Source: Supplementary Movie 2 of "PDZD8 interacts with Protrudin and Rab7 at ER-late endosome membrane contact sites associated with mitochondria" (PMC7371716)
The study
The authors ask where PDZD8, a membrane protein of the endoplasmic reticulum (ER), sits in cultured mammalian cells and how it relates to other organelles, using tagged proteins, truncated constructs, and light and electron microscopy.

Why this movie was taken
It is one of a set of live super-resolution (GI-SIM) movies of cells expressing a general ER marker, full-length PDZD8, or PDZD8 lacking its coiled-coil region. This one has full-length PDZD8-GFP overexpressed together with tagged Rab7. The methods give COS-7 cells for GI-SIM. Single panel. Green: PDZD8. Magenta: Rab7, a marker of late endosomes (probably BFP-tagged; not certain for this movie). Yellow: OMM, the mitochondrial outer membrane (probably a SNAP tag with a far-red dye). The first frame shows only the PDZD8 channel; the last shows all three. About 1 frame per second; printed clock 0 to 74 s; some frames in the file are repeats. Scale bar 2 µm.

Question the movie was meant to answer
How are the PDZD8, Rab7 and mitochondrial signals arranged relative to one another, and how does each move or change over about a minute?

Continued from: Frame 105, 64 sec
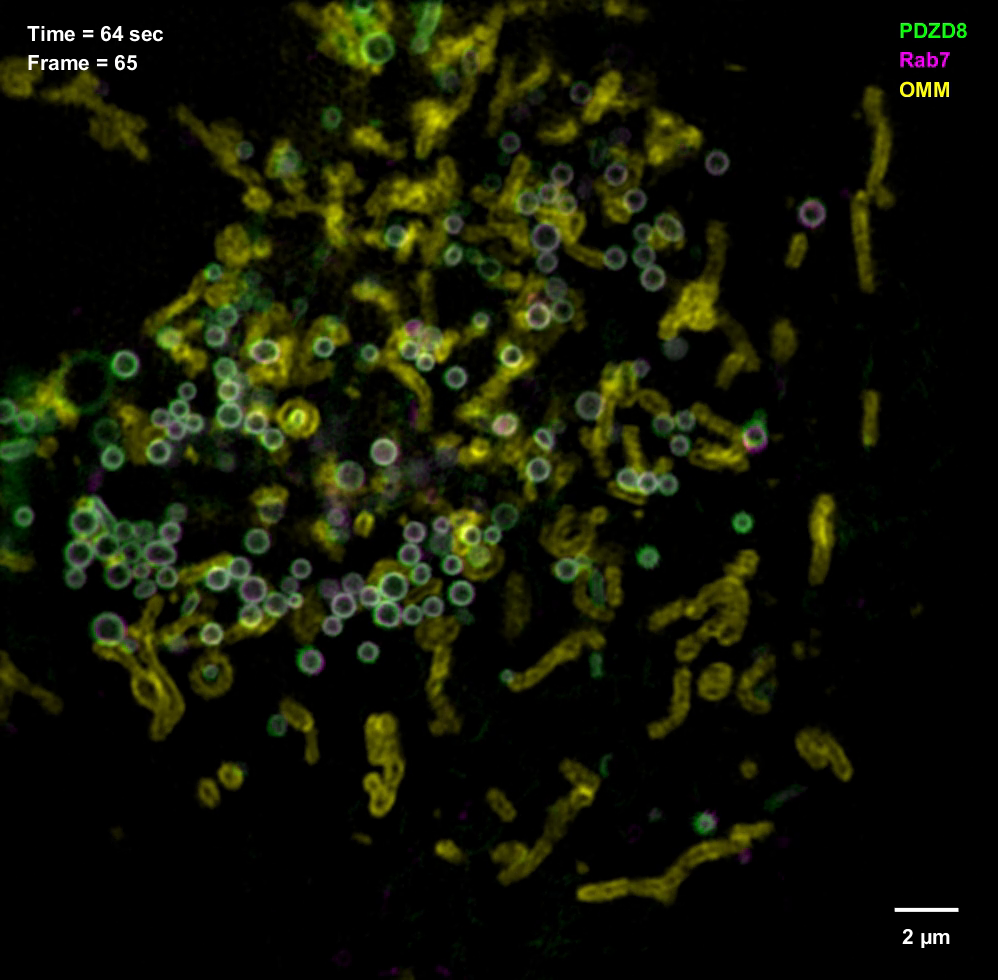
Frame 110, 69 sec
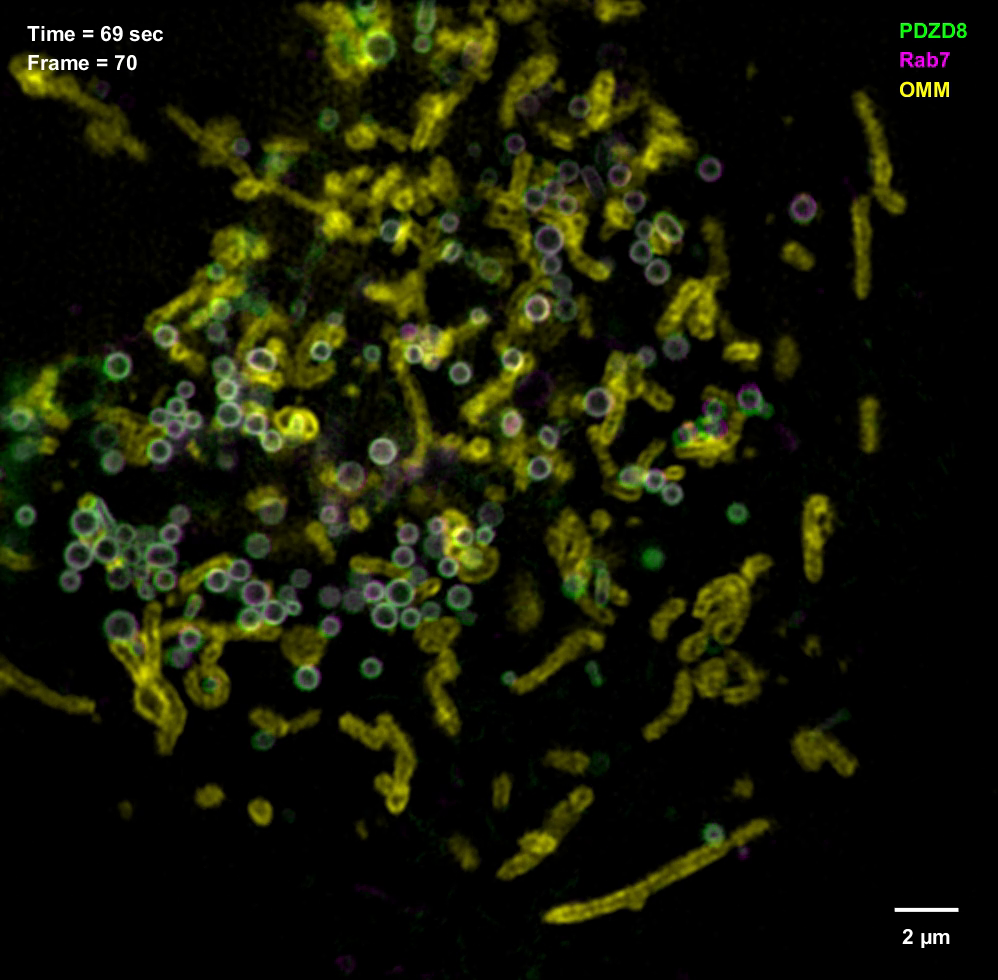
Small groups of PDZD8-coated late endosomes can move together onto a mitochondrion, which suggests shared transport followed by contact. Right of the cell's middle, a trio shifts roughly 1 µm outward in steps between 64 and 69 s, onto a V-shaped mitochondrion that compacts around them. Their PDZD8 and Rab7 rims separate at times, but sequential recording of moving endosomes explains that better than coat loss.

In the far lower periphery, the long mitochondrion straightens and extends inward by about 1 µm, probably under cytoskeletal pulling, and ends up touching the body that had detached from it. That contact is therefore regained, though partly by chance sweep, perhaps. The PDZD8 body inside the lower mitochondrial ring shifts about 0.4 µm with it, favouring real enclosure over passing overlap.

The original encircled endosome is still inside its mitochondrion, as a short PDZD8- and Rab7-bearing rod flanked by outer-membrane outlines, so that enclosure persists although the pair is seen from a tilted angle. Below the clusters, another mitochondrion unfolds without a coated endosome at its bend.

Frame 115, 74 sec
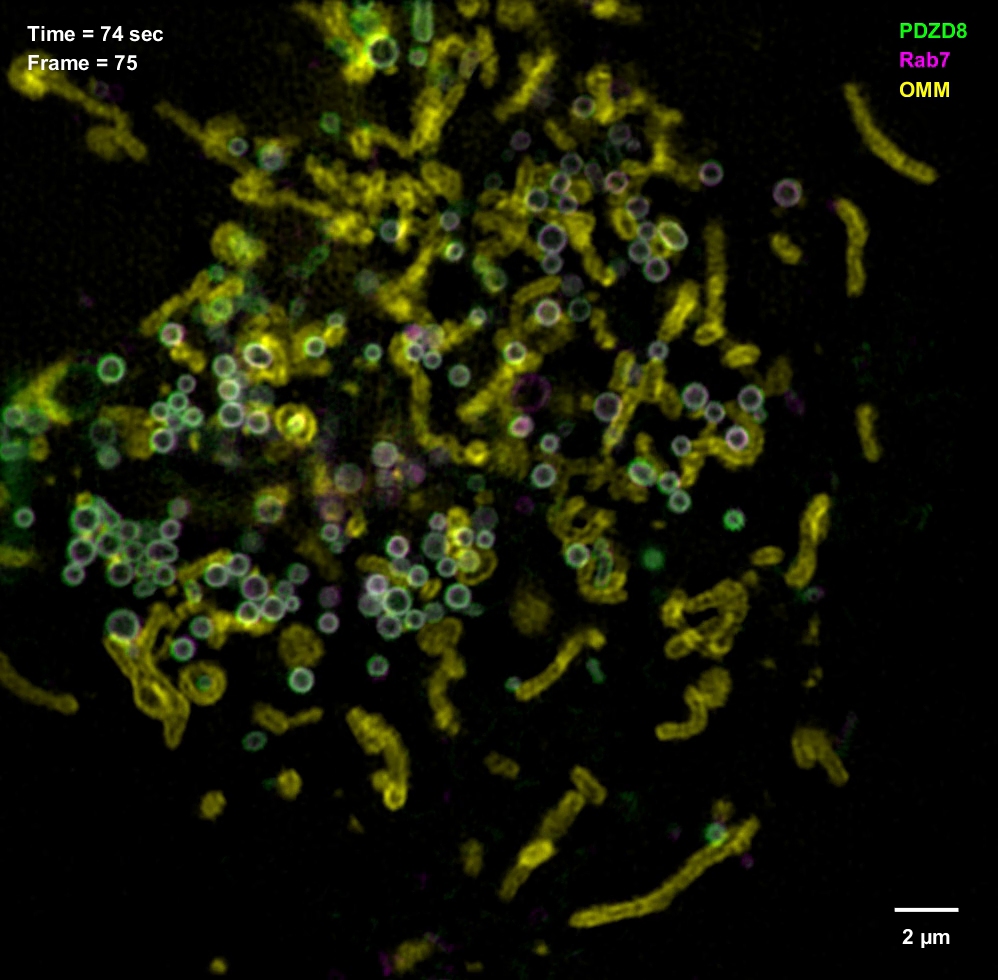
PDZD8-coated late endosomes can move back and forth with a mitochondrion, a strong sign of attachment. In the far lower periphery, the long mitochondrion slides over 1 µm inward between 70 and 72 s, then back outward; the PDZD8- and Rab7-bearing body on its flank reverses with it, travelling about 0.8 µm each way. I called this contact partly chance, but the shared reversal makes tethering likelier, though one motor-driven track could carry both.

Right of the middle, the endosome group spreads apart on its mitochondrion, one remaining in its bend. PDZD8 and Rab7 rims realign as they slow, supporting sequential recording. The original encircled endosome is compact again within an inner outer-membrane rim, as if its mitochondrion had tilted back toward end-on view.

A Rab7 ring about 1.2 µm across sharpens near the middle with almost no PDZD8: Rab7 alone does not ensure coating. The two far-peripheral rods now separate clearly, with no coated endosome between them.

Over the minute, the PDZD8 coat generally outlasts its mitochondrial contacts, although a few contacts last as long.

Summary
PDZD8 is an ER protein whose coiled coil binds GTP-loaded Rab7 on late endosomes [PMC8458453], bringing ER and endosome close enough to exchange lipid. Here overexpressed PDZD8 already outlines more than a hundred round bodies at 0 s, most of which also carry Rab7 at their rims. The coats persist through the 74 s while the endosomes shift, rotate, change outline and sometimes travel 1–2 µm, probably on microtubules. Brief separations of PDZD8 and Rab7 during fast moves probably reflect sequential recording.

Mitochondria are less constant partners, but some contacts last. One mitochondrion encloses an endosome from 0 to 74 s, and a small coated body sits in the crook of a V-shaped mitochondrion from about 21 s to the end. At 27–28 s a shortening mitochondrial arm seems to tow a bright endosome about 0.9 µm, and at 70–74 s a coated endosome reverses with the long lower mitochondrion. In contrast, the right-peripheral endosome leaves its neighbour by 28 s, regains contact at 30 s and separates again by 61 s. Many mitochondria bend, meet or part without a coated endosome nearby, so cytoskeletal pulling probably drives much of their remodelling.

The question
The movie answers this partly. It clearly shows PDZD8 and Rab7 sharing the rims of most late endosomes and moving together. In the companion movies, by contrast, a general ER marker and PDZD8 lacking its coiled coil both spread through the tubular ER and are hardly brighter at Rab7 bodies than around them, so the coiled coil is needed for the coating. Mitochondria have separate outlines: some touch or enclose coated endosomes, many do not. In this crowded cell, coated bodies lie against mitochondria only slightly more often (by 5–10 percentage points) than the same bodies displaced at random by 1–2 µm, so closeness alone says little. Towing, shared reversal and lasting contacts support three-way tethering, which fits other work placing PDZD8 where ER, endosomes and mitochondria meet [PMC7769939]; shared tracks remain possible. The movie cannot show binding, lipid transfer, wrapping ER or endogenous PDZD8 behaviour.

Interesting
PDZD8 and Rab7 do not always match. A 2 µm ring has PDZD8 but little Rab7 from 0 to 74 s, a 1.2 µm ring has Rab7 but little PDZD8 at 74 s, and a small, mobile coated endosome has about half the usual Rab7 relative to PDZD8. Another Rab7 partner or lipid may gate recruitment. The mismatch is clear, the cause a guess; endogenous tagging with a Rab7-GTP sensor and lysosomal and ER markers would test it.

Some mitochondria enclose endosomes. The first enclosed one turns from a dot in concentric rings to a rod between bars after about 21 s and back by 72–74 s, as a tilting sleeve or cup would. A PDZD8-bearing body also appears inside a lower ring from 61 s. The cell expressing only the ER marker also has a mitochondrion curled around a Rab7 body, so PDZD8 overexpression is not required; another ring here was empty. Volume imaging and correlative electron microscopy would test enclosure.

Between 56 and 57 s an oval endosome rounds up with its coat intact, at about constant membrane area. Released tension is probable; depolymerizing microtubules would test it.

